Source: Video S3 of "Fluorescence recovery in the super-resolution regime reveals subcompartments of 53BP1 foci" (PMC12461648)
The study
The authors combine fluorescence recovery after photobleaching (FRAP) with lattice structured illumination microscopy (SIM) in living human hTERT-RPE1 cells, to follow the DNA repair protein 53BP1 in nuclear foci. 53BP1 is tagged with EGFP at its own gene by CRISPR-Cas9.

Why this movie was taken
It shows one FRAP experiment on untreated cells. Green is 53BP1-EGFP; the red arrow marks the single focus bleached with a 473 nm laser at 5 s. A title card introduces the first part (3A, widefield unprocessed) and calls the focus "amorphous", the authors' word for an irregular outline. By the caption, the same recording is shown unprocessed (3A), SIM-processed (3B) and diSIM-processed (3C; lateral resolution about 60 nm), apparently one after another, so the clock should restart. Stacks were taken every 5 s; the last frame reads 229 s. Scale bar 10 µm. Display may be saturated.

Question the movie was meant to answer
After bleaching, how does the EGFP signal in the marked focus change over time and across its area, and does this look the same in the three reconstructions?

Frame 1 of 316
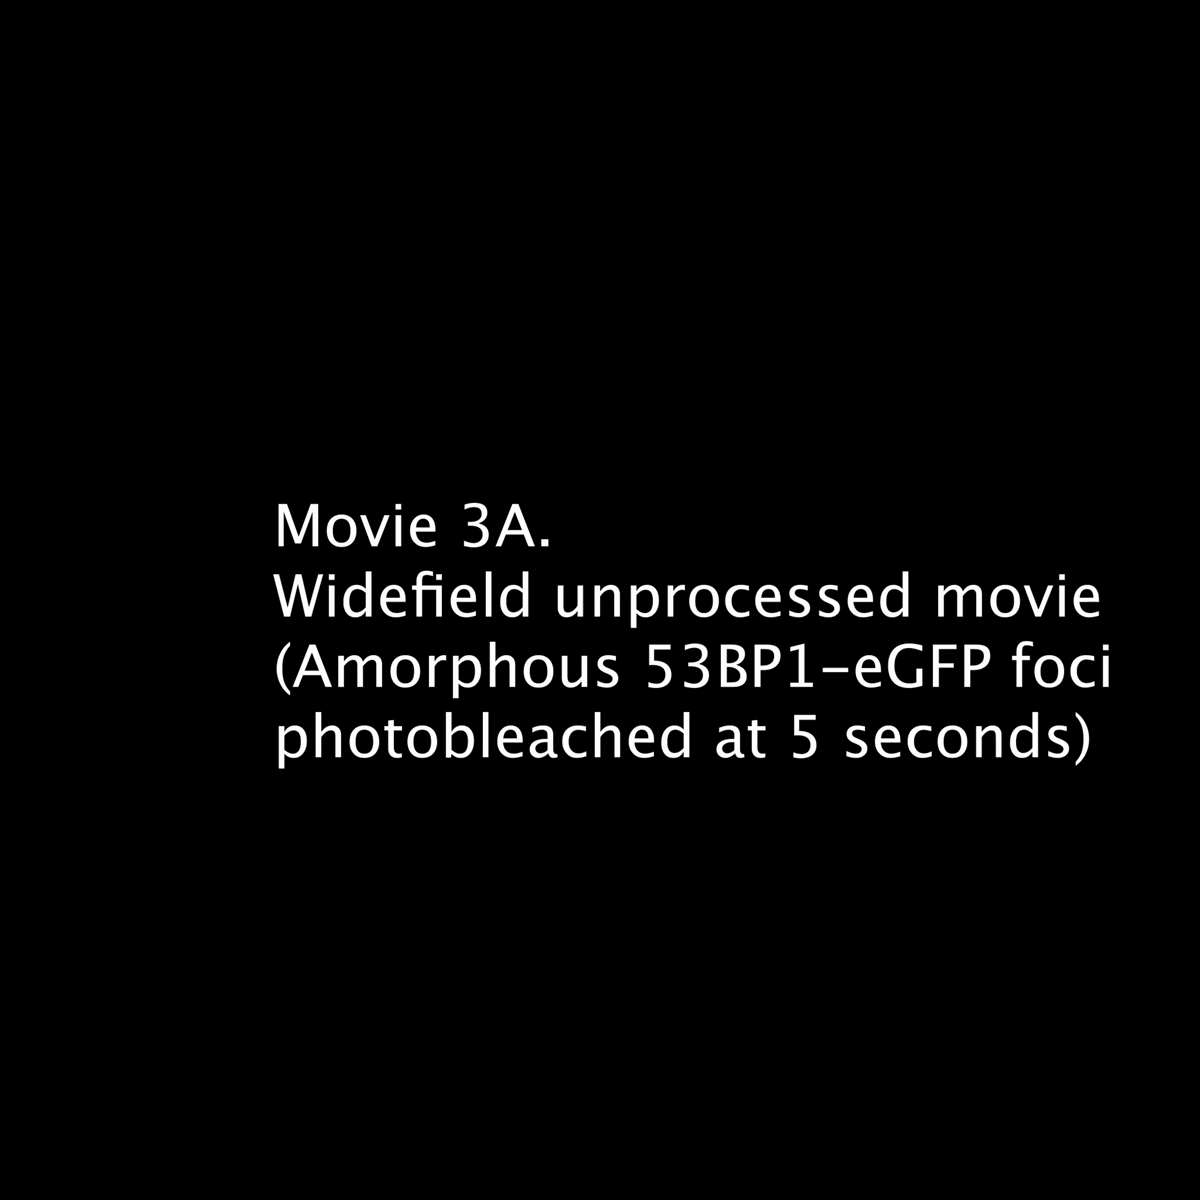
53BP1 is a chromatin-binding scaffold in the nuclei of these human retinal pigment epithelial cells. From other work, it accumulates around double-strand breaks by reading two histone marks together, H4K20 dimethylation and the RNF168-dependent ubiquitin on H2AK15. It also self-associates, and the resulting focus recruits partners such as RIF1 and shieldin that limit resection of the DNA ends. Untreated cells still carry foci, often large G1 bodies over DNA left under-replicated in the previous cycle; whether the focus chosen here is one of these is unknown.

A focus can look stable while its molecules continually leave and are replaced from the nucleoplasm. Bleaching destroys EGFP fluorescence but should leave most 53BP1 in place, so returning signal will report unbleached molecules arriving from outside the focus or redistributing from any unbleached part. Its rate reflects diffusion and binding, and any lasting deficit would suggest tightly held protein or a depleted fluorescent pool. Uneven return across the focus could mean that subregions exchange differently.

No cell is visible yet: the title card only announces the widefield recording of amorphous foci, bleached at 5 s, so the state of 53BP1 before bleaching remains to be seen.

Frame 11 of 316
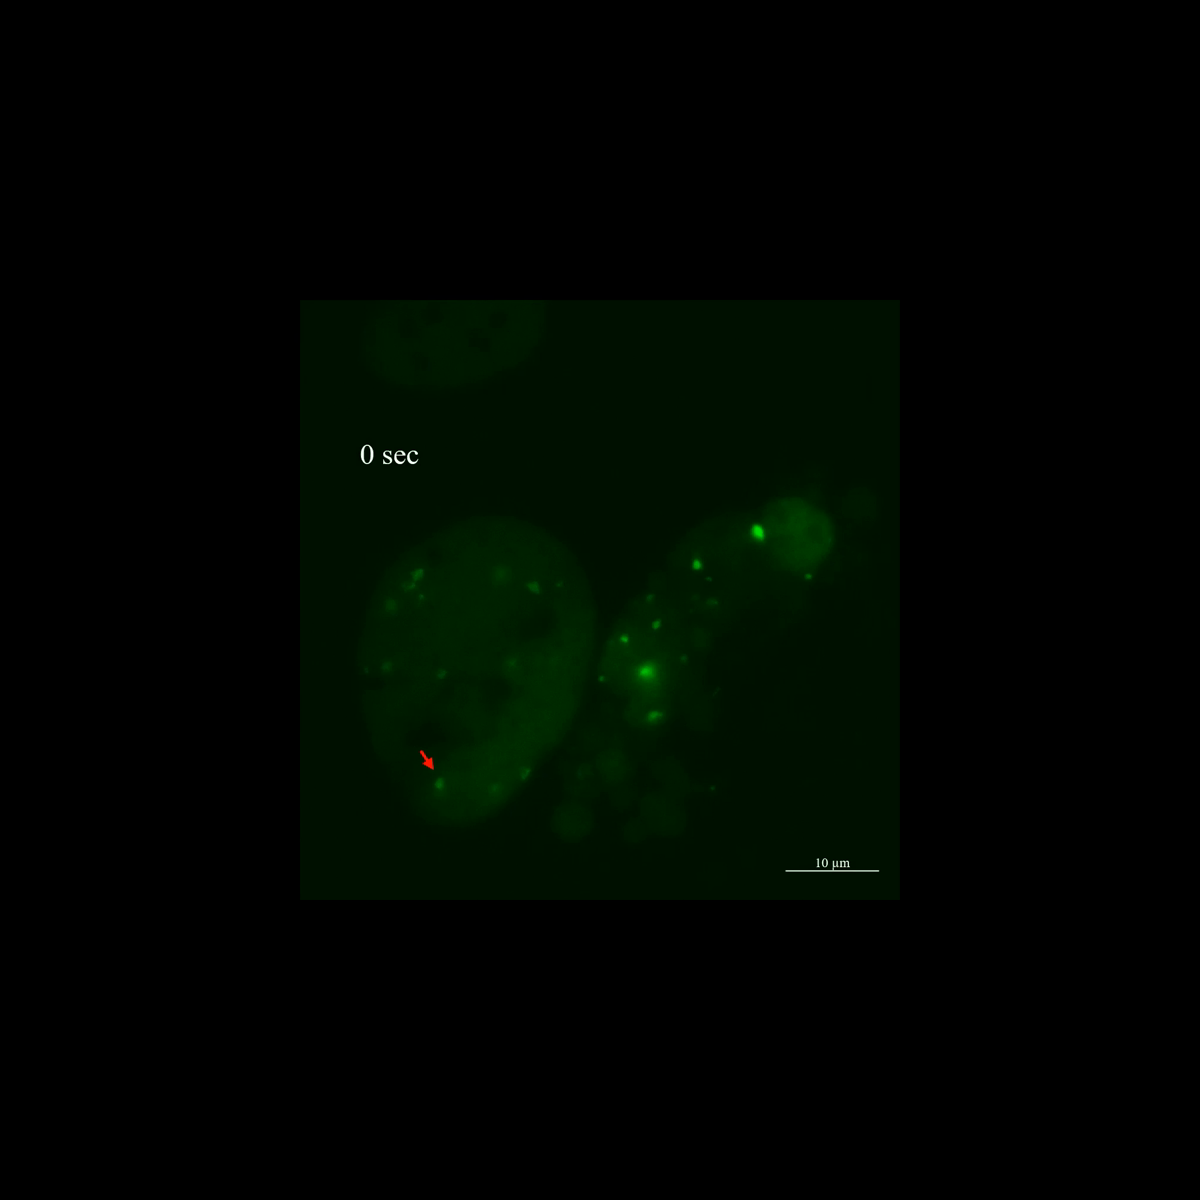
Before the bleach, at 0 s, 53BP1 in the target nucleus is split between two pools: a dim one spread through the nucleoplasm and roughly a dozen foci where it is concentrated on chromatin. The diffuse pool is the likely source of replacement molecules after bleaching. It is thinner in a few patches that are probably nucleoli, which typically exclude 53BP1. The marked focus, about 1 µm across, lies near one end of the nucleus. Other foci differ in brightness and outline, and one group near the opposite end is irregular and clustered; the hazier ones may simply lie out of the focal plane in widefield.

This many foci in an untreated cell suggests endogenous damage, perhaps replication stress. The nucleus is also large, about 25 by 33 µm, so extra DNA content is possible but untested. A neighbouring nucleus shows no obvious foci. The adjacent cell has brighter puncta among rounded, faint bodies, possibly a fragmented nucleus, though autofluorescent vesicles could contribute.

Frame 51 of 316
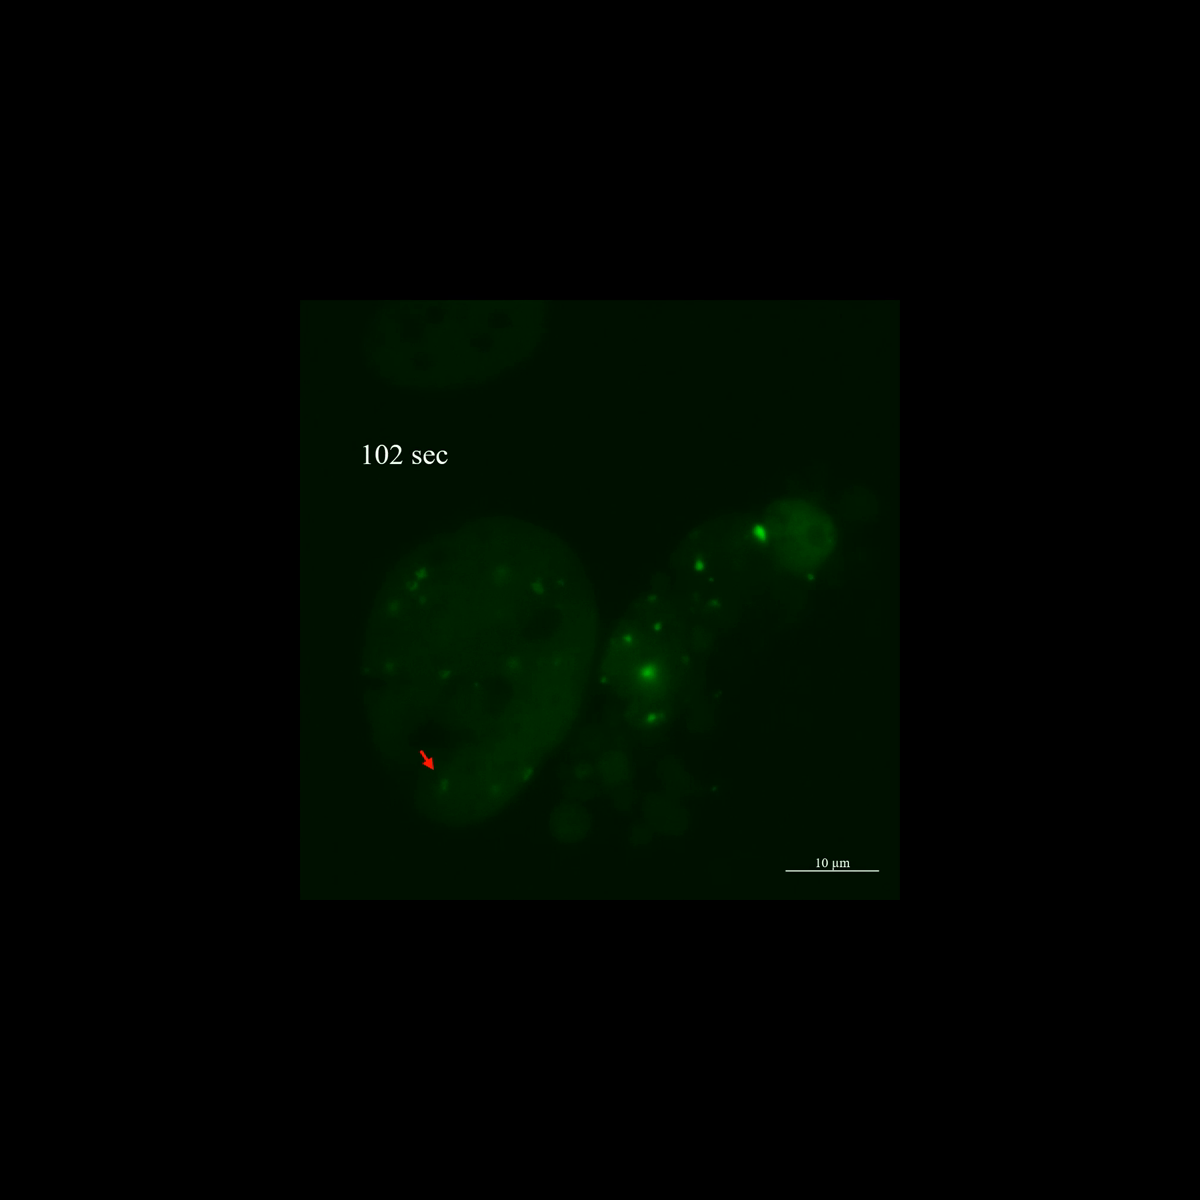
53BP1 is exchanging through the marked focus, and the bleach emptied more than the focus itself. At 5 s the site is no brighter than its surroundings, and the nucleoplasm within 1–2 µm has fallen to a little under half, so part of the local free pool was bleached too. A faint spot is back by 10–15 s. It reaches about a quarter of its starting signal at 20 s and 40% at 51 s, then stays near 45% to 102 s. Unbleached 53BP1 has therefore entered and bound at the same site within tens of seconds, so the binding platform, presumably modified chromatin plus resident 53BP1, outlasted the loss of fluorescence.

The surrounding nucleoplasm refills over similar times, levelling at about 35–40 s, while the focus levels at about 55 s. The return therefore probably mixes restocking of the local pool with the wait for bleached molecules to unbind and free their sites, and its rate is not a clean measure of unbinding.

A tightly held fraction could explain why the focus stays dim, but so could recovery still under way. Other foci in this nucleus lose only about 15% by 102 s, so general fading is an unlikely main cause. The returned signal looks small and slightly elongated, but widefield cannot show whether subregions refill differently.

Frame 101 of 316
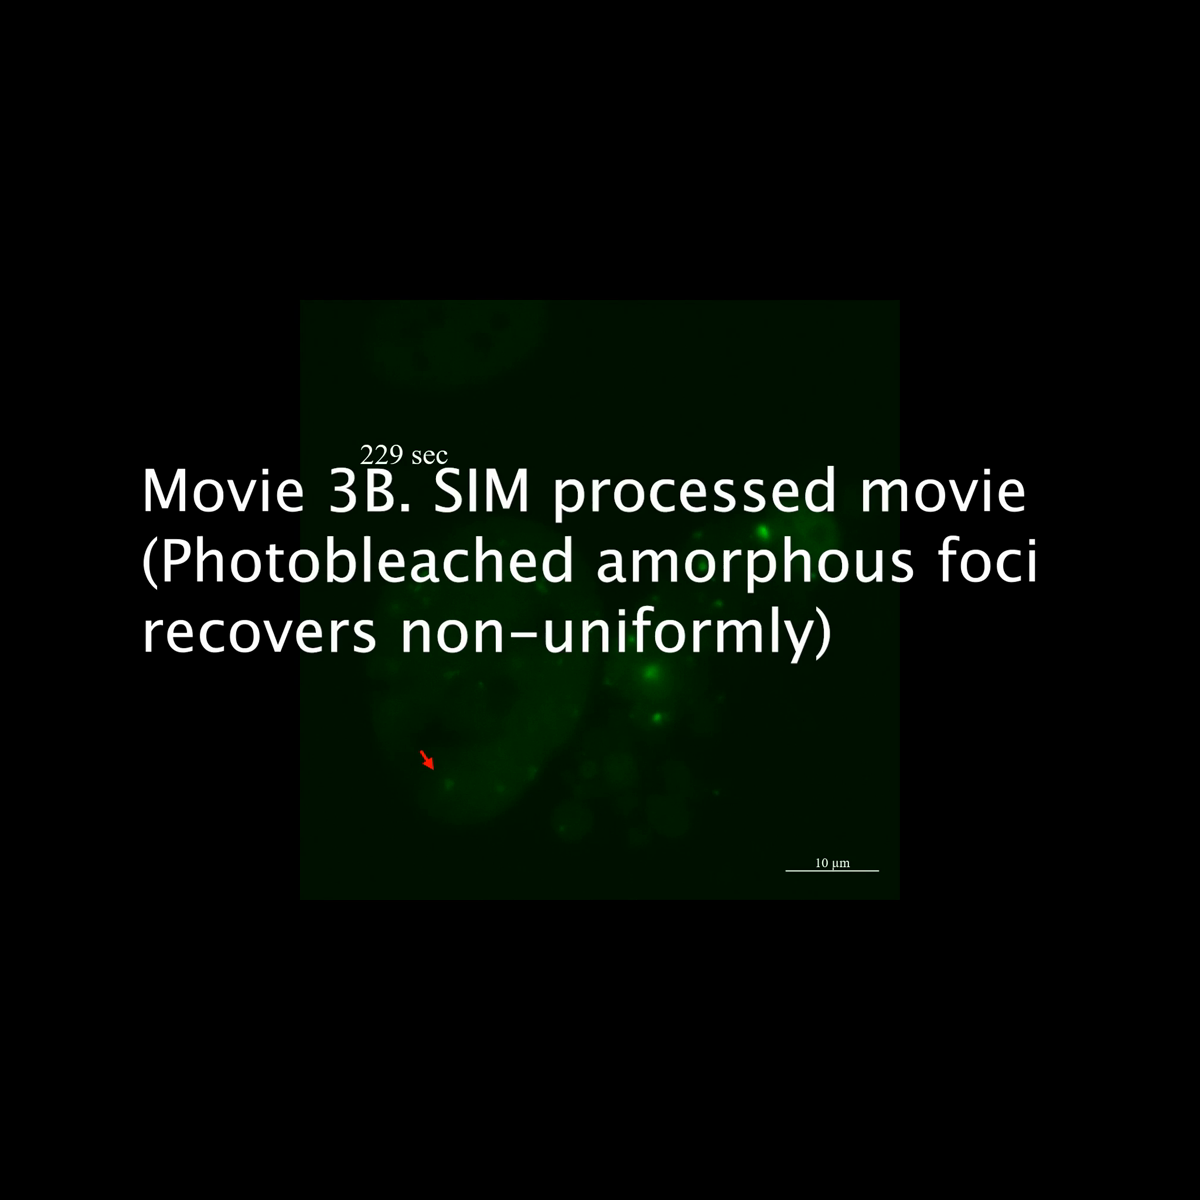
53BP1 probably keeps returning to the marked site, though more slowly than in the first minute. From 102 to 229 s the focus itself brightens only slightly, from about 46% to about 50% of its starting signal. Over the same time the unbleached foci fall from about 85% to about 63%, and the nucleoplasm and the neighbouring nucleus dim too, so repeated imaging is probably bleaching EGFP everywhere. Measured against the unbleached foci, the marked focus climbs from about half to roughly 70–80%.

The flat signal therefore more likely reflects arrival offset by fading than an end to exchange. A tightly held fraction remains possible, but it should be smaller than the uncorrected plateau suggests. The comparison is rough, because some unbleached foci may lose signal by leaving the focal plane.

The focus keeps its place among its neighbours, as expected if its binding platform is anchored to chromatin that barely rearranges over minutes.

The card for the SIM version states that recovery is non-uniform. That is the authors' conclusion; this widefield view does not resolve it.

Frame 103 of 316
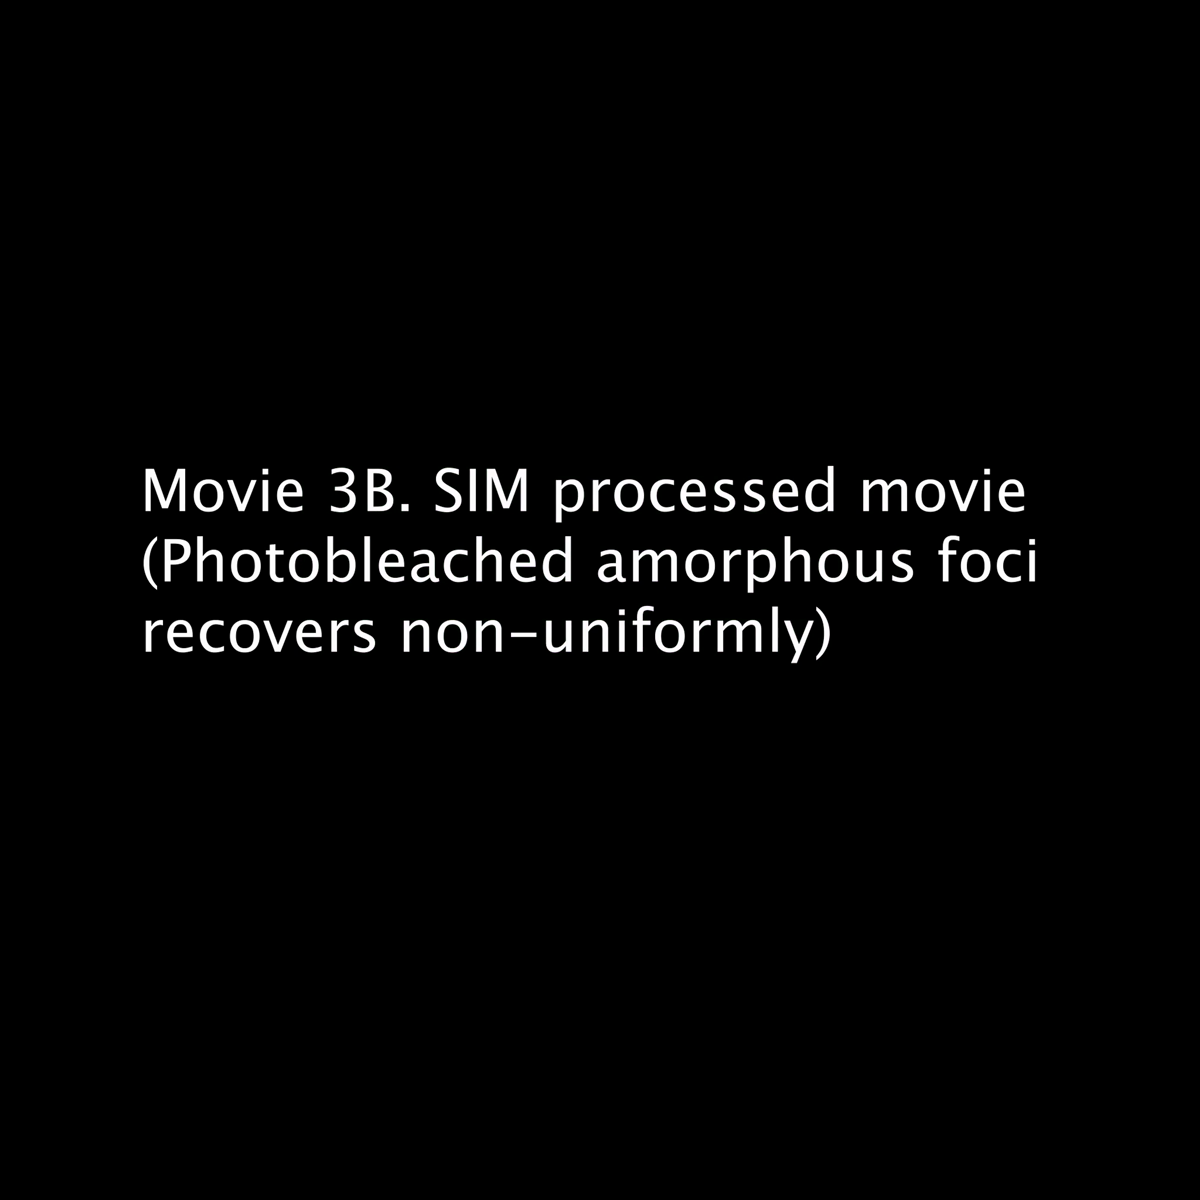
No new 53BP1 behaviour is visible here, because only the card for the SIM version is on screen. By the caption the same recording now restarts, so it will show the same molecules exchanging at the same focus, and agreement with the widefield view will not count as an independent repeat.

What SIM can add is where 53BP1 returns. If binding sites or turnover differ across the focus, some parts should regain signal earlier or more strongly. Even refilling would instead suggest well-mixed exchange throughout. A patchy return would need comparing with the focus before bleaching, since dense chromatin patches could look brighter simply by holding more 53BP1, and reconstruction of a dim focus can itself create grainy texture.

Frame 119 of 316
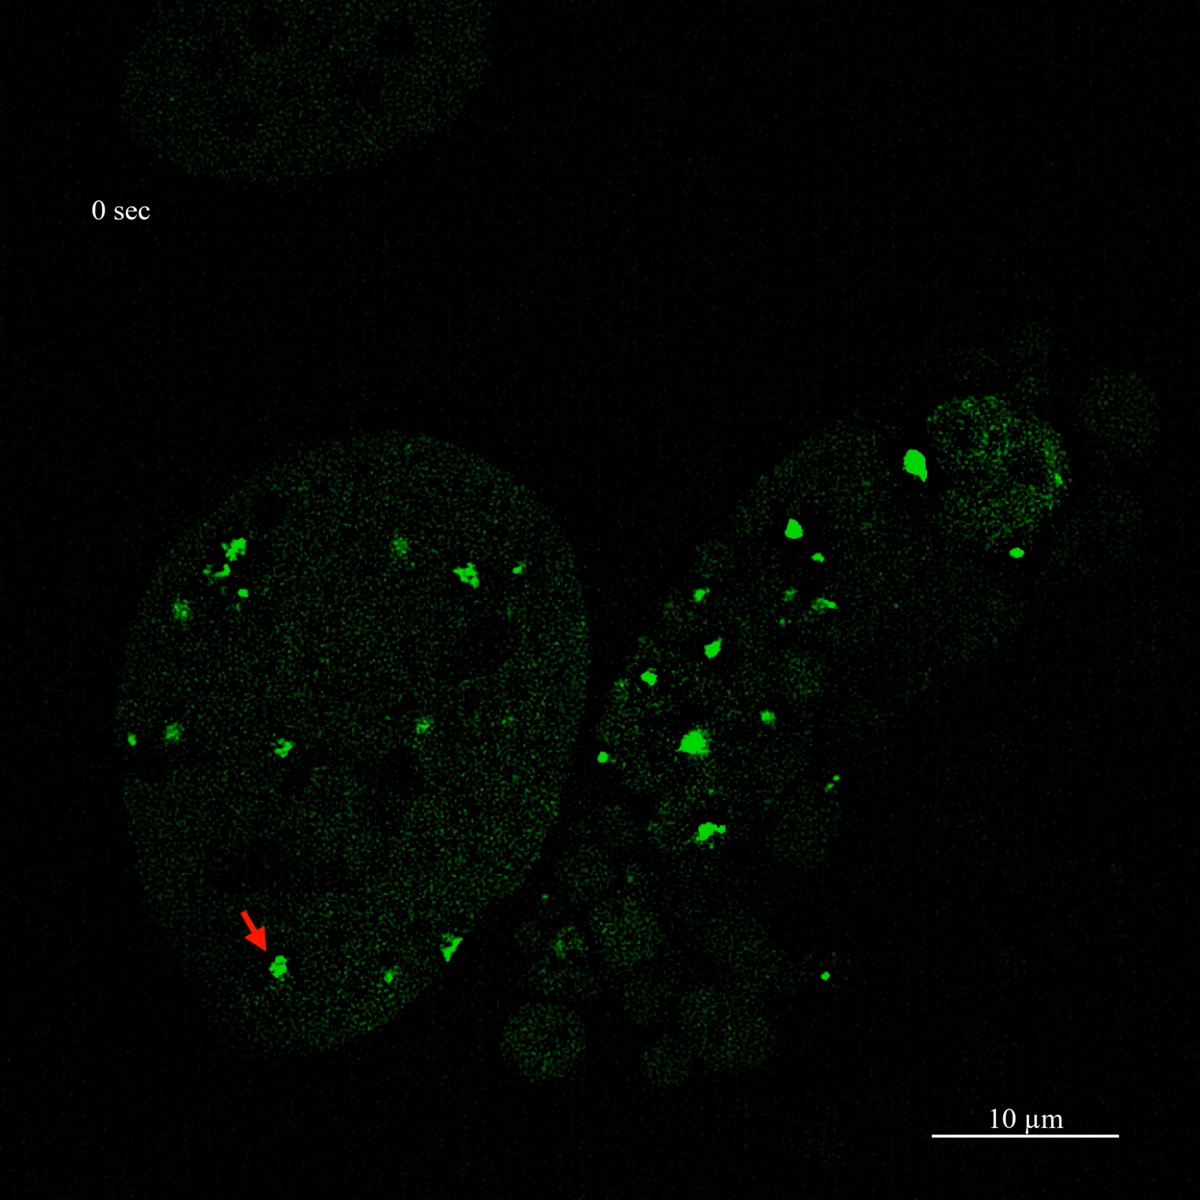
Before bleaching, 53BP1 within many foci is already unevenly packed, which is the baseline any patchy recovery must be judged against. The SIM clock is back at 0 s, and the marked focus, roughly 1 µm across, now appears as a compact, lobed mass. Several others in this nucleus break into bright lumps joined around darker gaps. In other work, 53BP1 foci consist of nanodomains, each thought to cover a compact chromatin domain, with RIF1 helping to arrange them; the lumps here could be such units, though the movie does not show the chromatin. A bright lobe may therefore simply hold more binding sites, and display saturation may hide differences inside it.

A few foci remain dim and granular, so they may be looser or carry less 53BP1 rather than only being out of focus. The fine worm-like texture of the nucleoplasm is probably reconstruction noise, not a 53BP1 network.

